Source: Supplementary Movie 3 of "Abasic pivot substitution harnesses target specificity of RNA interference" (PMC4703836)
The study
The authors test chemical changes to the guide strand of small RNAs (siRNAs and microRNAs), asking how each change affects repression of perfectly matched targets and of targets matched only through the short seed region. One test uses miR-124, a microRNA whose targets are linked to neuronal differentiation, in the mouse neuroblastoma line Neuro-2a (N2a).

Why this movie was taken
It is one of three time-lapse movies of N2a cells, given unmodified miR-124, miR-124 with an abasic spacer at position 6, or (here) miR-124-2me, which carries a 2'-O-methyl nucleotide at position 2. RNA duplexes were transfected at 50 nM with RNAiMAX. Single greyscale view, with no fluorescent marker described; Lumascope 400, 10x lens, one image every 20 min, from 26 to 86 h after transfection. The hour is printed in red. The file opens with a title or transition graphic before the cells. No scale is given for the movie.

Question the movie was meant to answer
How do the shape and arrangement of N2a cells behave over time after transfection with miR-124-2me?

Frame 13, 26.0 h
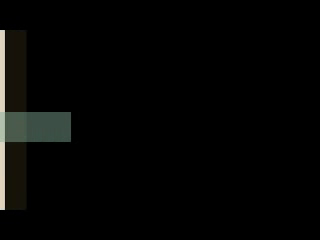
Neuro-2a cells are mouse neuroblastoma cells, dividing neural-crest-derived cells that retain the ability to differentiate and extend neurites. In other work, raising miR-124 pushes such cells toward a neuronal state. Argonaute takes up the duplex, discards the passenger strand and uses the guide's seed, roughly nucleotides 2 to 8, to find short matches in many mRNAs. Repressing targets such as Ptbp1, which holds back neuronal splicing, favours differentiation.

The experiment asks whether that programme survives a 2'-O-methyl group on guide nucleotide 2, at the start of the seed. In siRNAs, this modification is known to weaken seed-only repression while largely sparing perfectly matched targets, probably because the methyl group disturbs how Argonaute holds the guide there. Since miR-124 acts mainly through seed matches, the modified guide might fail to drive differentiation, leaving cells compact and proliferating; if enough activity remains, neurites should appear. Neurite length, cell spreading, clustering and cell number will be the readouts, though shape alone cannot report target repression.

The cells' state cannot yet be judged, because this frame holds only the opening graphic, with no cells in view. By 26 h after transfection, guide loading and target repression would normally be under way, so the first cell images will not be an untreated baseline.

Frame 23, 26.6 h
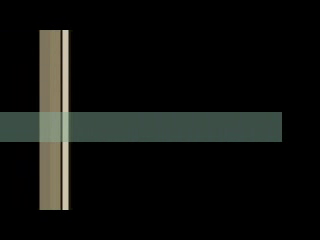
The N2a cells are still out of view: every frame in this interval belongs to the animated opening graphic, so nothing here bears on their shape, number or arrangement. The movement on screen is title animation, and the hours worked out from frame number do not yet correspond to time in culture. The first printed hour alongside cells will set the real starting point.

That first cell image will matter because miR-124 acts slowly on form. Repressed mRNAs can fall within hours, but existing proteins must then decay and the cytoskeleton reorganise before neurites lengthen, which in neuroblastoma lines generally takes a day or more. If the modified guide keeps useful seed activity, some cells may therefore already carry short processes when they appear. N2a cells can also put out short processes spontaneously, so sustained extension over the following hours would be more telling than their mere presence.

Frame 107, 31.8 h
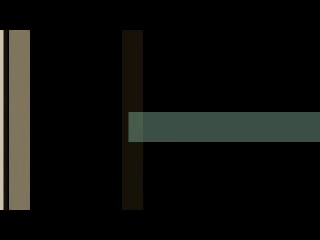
The N2a cells still cannot be seen, so this interval says nothing about their shape, growth or survival. The title card reads N2a-miR-124-2me and then clears, which confirms that the culture to come received the seed-modified guide. The 26.6 to 31.8 h labels cover title animation and should not be counted as five hours of cell behaviour.

The treatment is a single transient dose, which matters for the later hours. Guides held in Argonaute are generally long-lived, but every division shares them between two daughters. If the methylated guide fails to slow proliferation, its concentration per cell should fall as the culture grows, probably weakening any remaining repression. Cells that leave the cycle would keep more of it. Division and neurite growth therefore need to be followed together once cells appear.

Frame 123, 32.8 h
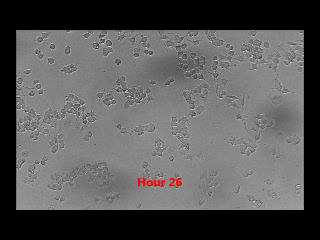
At 26 h after transfection, by the printed clock, most N2a cells remain compact and undifferentiated in form. They sit in islands of a few to several dozen small, rounded or angular cells, with bare substrate between. Such islands are typical of N2a cultures, where daughters often stay beside each other and neighbours adhere, probably through cadherins and NCAM, although one image cannot separate division from aggregation after plating.

A minority look different: some carry short, pointed processes, a few between islands are drawn out with thin extensions several cell bodies long, and a few are broad and flat. Extensions like these need bundled microtubules behind an actin-rich tip, so the machinery for neurite growth is available. They could reflect residual miR-124 activity, but untreated N2a cells also make them, and uneven transfection would add variety. This mixed state is the reference: extension in many more cells would suggest retained seed activity, whereas expanding compact islands would suggest its loss.

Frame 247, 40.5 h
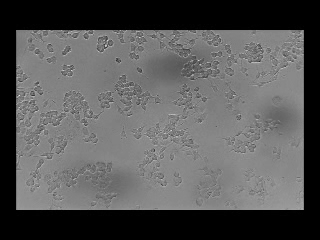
The N2a cells are gathering into larger, more continuous islands while most stay compact, so widespread neuronal differentiation has not appeared. In the centre, several small groups that were separate at 26 h shift toward each other and join into a branched cluster. Cells between them become drawn out, bridging the gap, before some shorten again. Actin-driven protrusions probably make first contact, and adhesion plus actomyosin tension then pulls neighbours together. Other islands tighten into rounded masses, as expected when cell-cell adhesion outcompetes attachment to the substrate.

Processes come and go: the long, thin extensions seen earlier on the right are no longer evident, while a strand and a lone pointed cell appear elsewhere. That turnover suggests exploration and migration rather than stable neurites, consistent with weakened miR-124 activity but not proof of it. Islands also seem fuller, probably partly through division, but merging prevents a reliable count. No new printed hour dates these changes.

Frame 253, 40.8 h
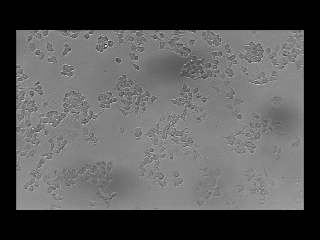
The N2a cells are still trading extensions for contacts, with individual cells changing shape from one recorded image to the next. The lone pointed cell in the central gap has lost its long points and become small and compact, and the cell group beside it has tightened. On the right, the long strand has drawn in to a shorter chain. Such quick shortening fits RhoA/ROCK-driven actomyosin contraction of weakly anchored processes, and supports the earlier reading of exploration over stable neurites.

Other cells extend instead: one beneath the large upper-central island now spreads into a triangle with a thin process reaching toward the smaller neighbouring island, and cells link the two central groups through a narrow bridge. A fine process between left-hand islands persists, so some contacts are probably stabilised by adhesion. Most cells remain compact and grouped, with no broad shift to a neuronal form. This short step cannot show whether guide activity is lost.

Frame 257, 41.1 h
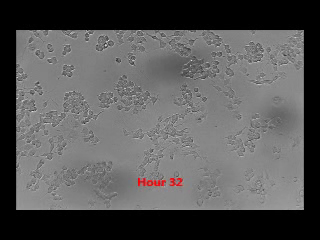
The N2a cells keep remodelling their contacts. The triangular cell beneath the upper-central island no longer stretches toward the smaller island: its process is gone and the island's lower edge is rounded again, so that contact was probably too weak to resist actomyosin contraction. In the central gap the opposite happens. The small compact group spreads and meets the main cluster through a narrow bridge, while the lone cell that had just rounded up now lies beside the group, pointed again, as expected if Rac/Cdc42-driven protrusion alternates with RhoA-driven retraction.

Forked and fine processes persist on the central cluster's far side, so some extensions outlast others, but most cells remain compact and grouped. Local elongation still looks more like migration and aggregation than widespread neuronal differentiation, although residual miR-124 activity in some cells cannot be excluded.

The printed hour now reads 32, but 28 images at 20 min each separate this one from the first, which puts it at about 35 h. The island merging reported at 40.5 h therefore took nearly nine hours, slow enough for division to have added cells alongside migration.

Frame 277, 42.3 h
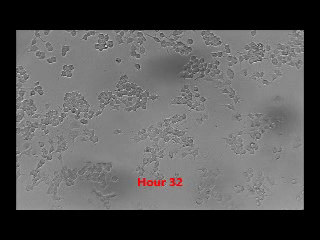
The N2a cells continue to turn over their extensions while their islands join, so adhesion still outlasts process growth. The smaller upper-left-central island, which failed to hold a contact earlier, now meets its larger neighbour along a bridge of cells. A chain of cells from the next island leads with a pointed process toward the pair, then shortens into a more compact arm. Cadherin- or NCAM-type adhesion probably stabilises such contacts while actomyosin draws the cells together.

In the gap above the upper-central island, one cell becomes bipolar, with a fine process several cell bodies long, and holds it through several images. It then shortens into a teardrop: the trailing process goes, while the leading one thins until only a faint line and its forked tip show. The cell body contracts, but this tip appears to stay attached. The curved strand on the right also breaks up into more compact cells. In the central gap, the lone pointed cell moves away from its group, showing that cells can leave clusters too.

These cells can build neurite-like extensions, but few keep them, which fits weak differentiation without proving that guide activity is lost. The interval spans only four recorded images, about 80 min, so this turnover is fast.

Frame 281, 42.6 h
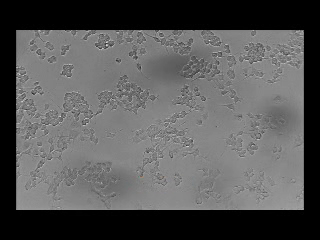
The N2a cells still switch between contracted and extended forms, and this single 20-min step shows the switch is reversible. The cell above the upper-central island that had shortened is drawn out again, and its fine leading process is distinct once more, ending at the same forked tip. Shortening there was therefore neither death nor a lasting loss of the ability to extend. Because the tip and a faint line had remained, the process was probably never fully retracted; cytoplasm flowing back into a thinned, still anchored shaft would restore it faster than new growth.

The lone cell in the central gap has gone from small and pointed to broad and faint, probably by flattening onto the substrate. Nearby, a spread cell has become more compact, so neighbours are not changing in step. On the central cluster, the fine straight process and the long extension at its right edge persist, and a narrow chain still links it to the island above.

Some processes therefore outlast this turnover, but most cells stay compact and grouped. The cell group newly visible below was hidden by the hour caption, so it is not evidence of growth.

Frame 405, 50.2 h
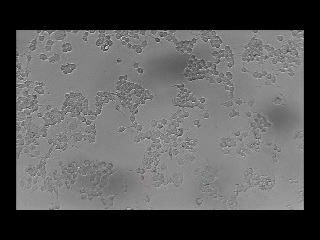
The N2a cells keep consolidating: contacts between islands strengthen while several longer processes are lost. The thin chain between the left-hand island and its upper-central neighbour thickens into a bridge several cells wide. Below it, pale, flat cells gather into a more continuous sheet that gradually meets the island along its edge. Cells also string out from the upper-central island's lower edge toward the central cluster, with slender cells stretched alongside. This fits adhesion holding contacts while actomyosin tension reshapes the margin, with division perhaps adding cells.

The lone cell in the central gap changes from flat to pointed, then moves across to a short chain of cells beside the central cluster, still trailing a fine process. This favours migration over stationary neurite growth for that cell. The bipolar cell above the upper-central island shortens again, and the central cluster's long right-hand extension, which earlier seemed to persist, is now gone.

A few new fine processes appear, so protrusion has not stopped, but most cells remain compact. Weakened miR-124 activity remains plausible, not demonstrated. No new printed hour dates this interval.

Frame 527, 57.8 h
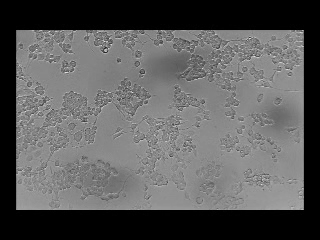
More N2a cells now become elongated, so the balance shifts from compact islands toward protrusion, mostly after the printed clock reaches 48 h. The lone cell first merges into the chain beside the central cluster. Pointed cells then emerge there, and two slender, bipolar cells finally lie side by side in the gap. As the beaded chain joining this cluster to the island above breaks up, the slender cells already lying along the island's edge become longer and straighter, probably stretched between adhesions by actomyosin tension and stiffened by microtubules.

Elsewhere, a long, curved process extends beyond the lower-left island, and long, straight processes appear at the upper right. This appearance in several regions weakens the earlier emphasis on declining extension and leaves room for delayed or residual miR-124 activity. Spontaneous differentiation, crowding and migration remain alternatives, because many cells stay rounded and grouped. Whether these processes last will be the better test.

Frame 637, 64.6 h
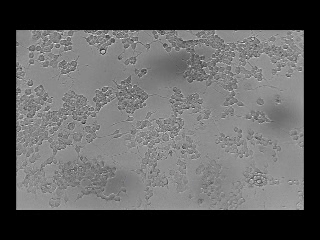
Some N2a cells now hold fine, neurite-like processes for several hours, a clearer neuronal feature than the short-lived extensions seen earlier. The upper-central island sends a thin process across the gap toward its right-hand neighbour. A cell below that island keeps a long, oblique process, and the two bipolar cells regroup, with fine extensions toward the left-hand island and the central cluster. A long, faint process also crosses toward the lower-left island. Their length and persistence suggest microtubule support, with contacts possibly stabilising the tips.

Retraction continues: the straight cells along the upper-central island's edge are lost early as its margin rounds up. The curved process beyond the lower-left island shortens to a stalk with a small rounded cell at its end, so that outgrowth became a cell contact. The earlier view that extension was mainly transient exploration no longer fits every cell. Residual miR-124 activity becomes more plausible, but spontaneous differentiation remains possible, and most cell bodies are still compact and clustered. The printed clock reaches 60 h.

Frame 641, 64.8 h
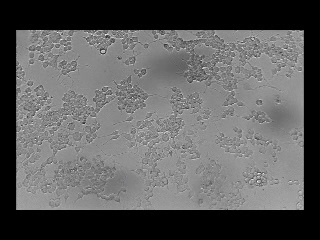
The N2a cells keep their longest processes while some neighbours contract, so stable and labile shapes coexist over what appears to be a single imaging step, about 20 min. The upper-central island still sends its thin process toward the neighbouring island, the cell below keeps its oblique extension, and the long process in the upper-right gap remains, which supports the earlier case for microtubule-backed neurites.

One of the two bipolar cells now has a process angled down toward the lower-left, rather than straight to the left-hand island. Its tip has probably lost one contact and found another, or the shaft has swung as the cell moved.

Contraction is quick elsewhere. A broad, flat lone cell on the right becomes smaller and denser, probably through actomyosin tension, although entry into mitosis or early stress would look similar. A drawn-out cell beside the right-hand island is also no longer evident. So brief a step neither strengthens nor weakens the case for residual miR-124 activity.

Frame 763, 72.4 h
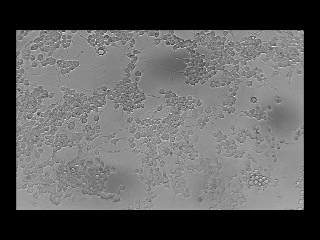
The N2a cells now extend several neurites from one island, the clearest outgrowth so far. The large island at upper right begins with short spikes on the margin facing the central gap. By mid-interval these become long, fine, roughly parallel processes that stay until the end. Such lengthening fits actin-rich growth cones leading while microtubules fill the shafts behind. The process between the upper-central island and its right-hand neighbour also lasts throughout, as does the long one near the lower-left island, and fine new ones appear at upper left.

Adhesion works alongside this: a column of cells joins the upper-central island to the cells above, and its gap with the left-hand islands closes. The oblique extension below that island is lost, so not every long process becomes stable.

Sustained outgrowth from several islands makes residual miR-124 activity more plausible, but high density or spontaneous differentiation could also produce it. Most cell bodies remain rounded and clustered, so any differentiation is partial.

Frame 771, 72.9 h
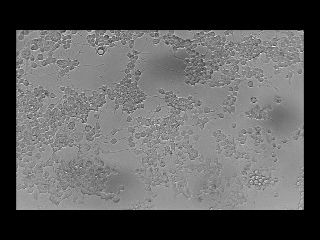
The N2a cells keep their sustained neurites while shorter, less anchored processes continue to turn over. The large upper-right island holds its long, parallel processes across the central gap, and the long process near the lower-left island also lasts. This supports the earlier view that microtubules and tip contacts stabilise some shafts.

In the small upper-left group, a fine process toward the open gap becomes more distinct, and another short one points away from the upper-central island's top edge. Between the left-hand and central clusters, by contrast, two pointed cells become rounder: one loses most of its slender extensions, while the other keeps its link to the central cluster. Local actomyosin contraction probably overcame weak adhesion there. The small island beneath the upper-right one also tightens, with cell bodies packing closer.

So brief an interval shows persistence and selective retraction rather than wider differentiation. It leaves residual miR-124 activity possible, while most cells remain compact and clustered.

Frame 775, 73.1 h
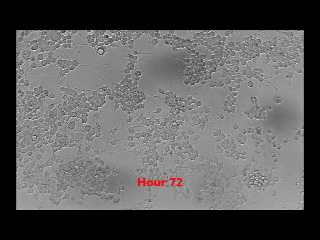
The N2a cells renew protrusion where some had just contracted, so the latest rounding was reversible. Between the left-hand and central clusters, the two rounder cells are pointed again, the lower with several short processes. Regrowth this fast fits actin-driven extension of cells that kept their substrate contacts.

Nearby cells also reach across gaps. At the central cluster's right edge, a broad cell becomes more angular and puts out fine processes, while the group to its right shows a thin spike pointing back toward it, though the two do not clearly meet. Farther right, a rounded, isolated cell becomes drawn out and joins the island beneath by a narrow stalk, probably adhesion followed by tension.

The long processes of the upper-right island and upper-left group persist, and the one near the lower-left island remains, though fainter. The clock reads 72, but most cells remain clustered, so residual miR-124 activity is still only a possibility.

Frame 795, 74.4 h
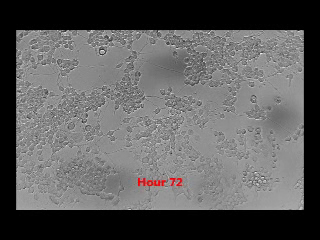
The N2a cells are now linking islands with neurite-like processes, so outgrowth increasingly connects groups rather than only probing gaps. The process from the upper-central island to its right-hand neighbour becomes a more continuous, straight shaft, and a finer oblique process extends from the same island toward a lone cell below. The small upper-left group gains fine extensions down toward the left-hand island while keeping its process into the open gap. Straightness suggests shafts under tension between adherent ends, probably with microtubules resisting collapse; synapses cannot be inferred.

Cells also move along these margins: a small rounded cell appears above the right-hand neighbour and settles against it, and the two pointed cells between the left-hand and central clusters draw together. On the right, the cell joined by a narrow stalk rounds up and the stalk is no longer evident, so that attachment failed.

The upper-right island's long processes persist. Partial differentiation is better supported, but its cause remains unresolved.

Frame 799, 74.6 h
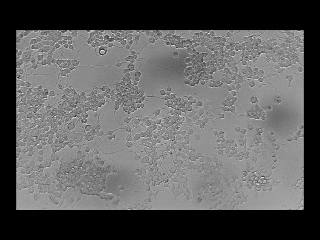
The N2a cells extend and tighten long processes between islands in this step, which supports the earlier reading that outgrowth now connects groups. The two cells between the left-hand and central clusters now lie on a long, curved process that reaches a rounded cell at the central cluster's edge and sweeps back toward the left-hand island. The lone cell below the upper-central island becomes spindle-shaped along its oblique link, as expected if attachments at both ends pull on it. The upper-left group's process now appears to reach the cell column across the gap, and another from the upper-central island's right-hand neighbour toward the upper-right island is more distinct. Microtubules probably support these shafts, while tip adhesion keeps them taut.

Rounding continues alongside: a pointed cell beside the lower-left island and several drawn-out cells at the central cluster's edge become compact. Selective stabilisation therefore fits better than uniform differentiation, and a role for miR-124 remains unproven.

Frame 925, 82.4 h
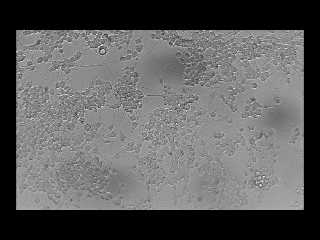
The N2a cells keep several inter-island neurites while other links fail, so stabilisation remains selective. The shaft from the upper-central island to its right-hand neighbour lasts throughout, and the upper-left group's process across the open gap becomes more distinct. Microtubules, perhaps with several neurites bundling together, could explain this strength. The upper-right island's long process also persists, but goes from nearly straight to kinked late on, suggesting that its tension slackened as the anchoring cells moved.

The spindle-shaped lone cell below leaves its place early and joins the central cluster, yet the fine oblique process from the upper-central island stays, now reaching that cluster. The cell moved while the process remained, so even a thin link can outlast its first partner. The long curved process between the left-hand and central clusters is gone by the end. The cell column above the upper-central island also separates late as the island draws into a compact mass, so actomyosin contraction and cohesion probably overcame that bridge. The small right-hand island keeps its long oblique process into open space and gains a second one late on.

Sustained neurites beside compact clusters support partial differentiation, but without the matched miR-124 cultures they cannot be assigned to residual guide activity.

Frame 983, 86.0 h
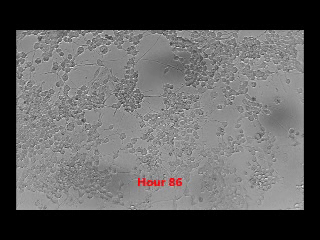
The N2a cells finish the movie still exchanging neurites and cell bodies between islands. The main shaft from the upper-central island to its right-hand neighbour lasts to 86 h, while the lower-left island sends a new straight process into the gap beside it from about hour 84, which persists. A cell below the upper-central island moves to the central cluster while fine, later beaded strands still join island and cluster, suggesting migration and adhesion can create links without stationary outgrowth.

Beside the upper-central island, a group of cells fans out from the margin into the gap above, becoming broad, flat and spindle-shaped. They resemble spreading, migrating cells more than neurons, so elongation here need not mean differentiation.

At upper centre, a long oblique process becomes straighter, as renewed tension would produce. The small right-hand island loses one of its long processes and the other fades. Cells again occupy the gap above the upper-central island, so the separation noted at 82.4 h was temporary.

Over 60 h, most cells stayed compact and clustered, while some gained sustained neurites after about 48 h. That is partial differentiation at most; judging the methylated guide's remaining activity requires the matched cultures and target measurements.

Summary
N2a cells divide, adhere and migrate while retaining the machinery to grow neurites. Transfected miR-124-2me should act through Argonaute, but a 2'-O-methyl group at guide position 2 is known from siRNA work to weaken seed-only repression while leaving the matched target silenced [PMC12744844]. Imaging began at 26 h with most cells compact, in separate islands. By about 35 h, counting images at 20 min each, islands had joined as adhesion and probably actomyosin tension drew cells together, while most long extensions formed and retracted within hours. After about 48 h elongated cells became more common, and by about 60 h some fine processes lasted for hours, probably with microtubule support. Around 70 to 72 h, several neurite-like processes crossed gaps from the upper-right island, and straight shafts linked other islands. Cell cover rose from about half of the measured field to about 85% by 86 h, so growth apparently continued, although merging and incoming cells prevent a true count. Most cell bodies stayed rounded and clustered. (Frame-derived labels include the title sequence and run almost 7 h ahead of culture time at first, converging by the end. The printed "32" sits where image spacing gives about 36 h; the other printed hours agree with the spacing.)

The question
After miR-124-2me, N2a cells mostly stay compact, gather into merging islands and become denser, while a minority gain long processes, mainly after 48 h. The movie answers the descriptive question clearly for this field: the frame labelled 40.8 h shows separate islands with few long processes, 57.8 h shows fuller islands and elongated cells, 72.9 h shows long processes crossing gaps, and 86.0 h shows dense, connected islands with a sustained shaft between two of them. Alone it cannot say whether differentiation is weakened. The two companion movies help. With unmodified miR-124, long processes are already plain by about 36 h and later form a network between discrete clusters. With the abasic spacer at position 6, cells close into an almost continuous compact sheet with few long processes, although that field began denser. The 2me field lies between, with fewer and later processes than unmodified miR-124, as expected if the methylated guide keeps part of its activity. This rests on one field per condition, with no untreated culture and no measure of targets or uptake, so retained activity is an inference. Partial differentiation is the most that shape supports.

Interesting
Late processes arise largely at island margins facing open gaps, while inner cells stay packed. Free substrate or local signals may permit outgrowth, though inner neurites would be hard to see. I am moderately sure of the pattern. Sparse labelling of cells plated on micropatterned islands would test it.

Some linking shafts stay straight, one at upper right kinks late, and one oblique process below the upper-central island remains after its partner cell moves away. Processes may carry tension between islands and help draw them together. The shapes are clear, the mechanics a guess. Laser cutting, with and without myosin II inhibition, should show whether cut ends recoil.

Cell cover rises while neurites appear. Either the same cells divide and extend, or a dividing majority surrounds a few that have left the cycle, perhaps those that received more guide. I am fairly sure both trends coexist, but not which cells contribute. A FUCCI cell-cycle reporter with a miR-124 seed-site sensor, tracked cell by cell in all three transfections and an untreated culture, would separate these.

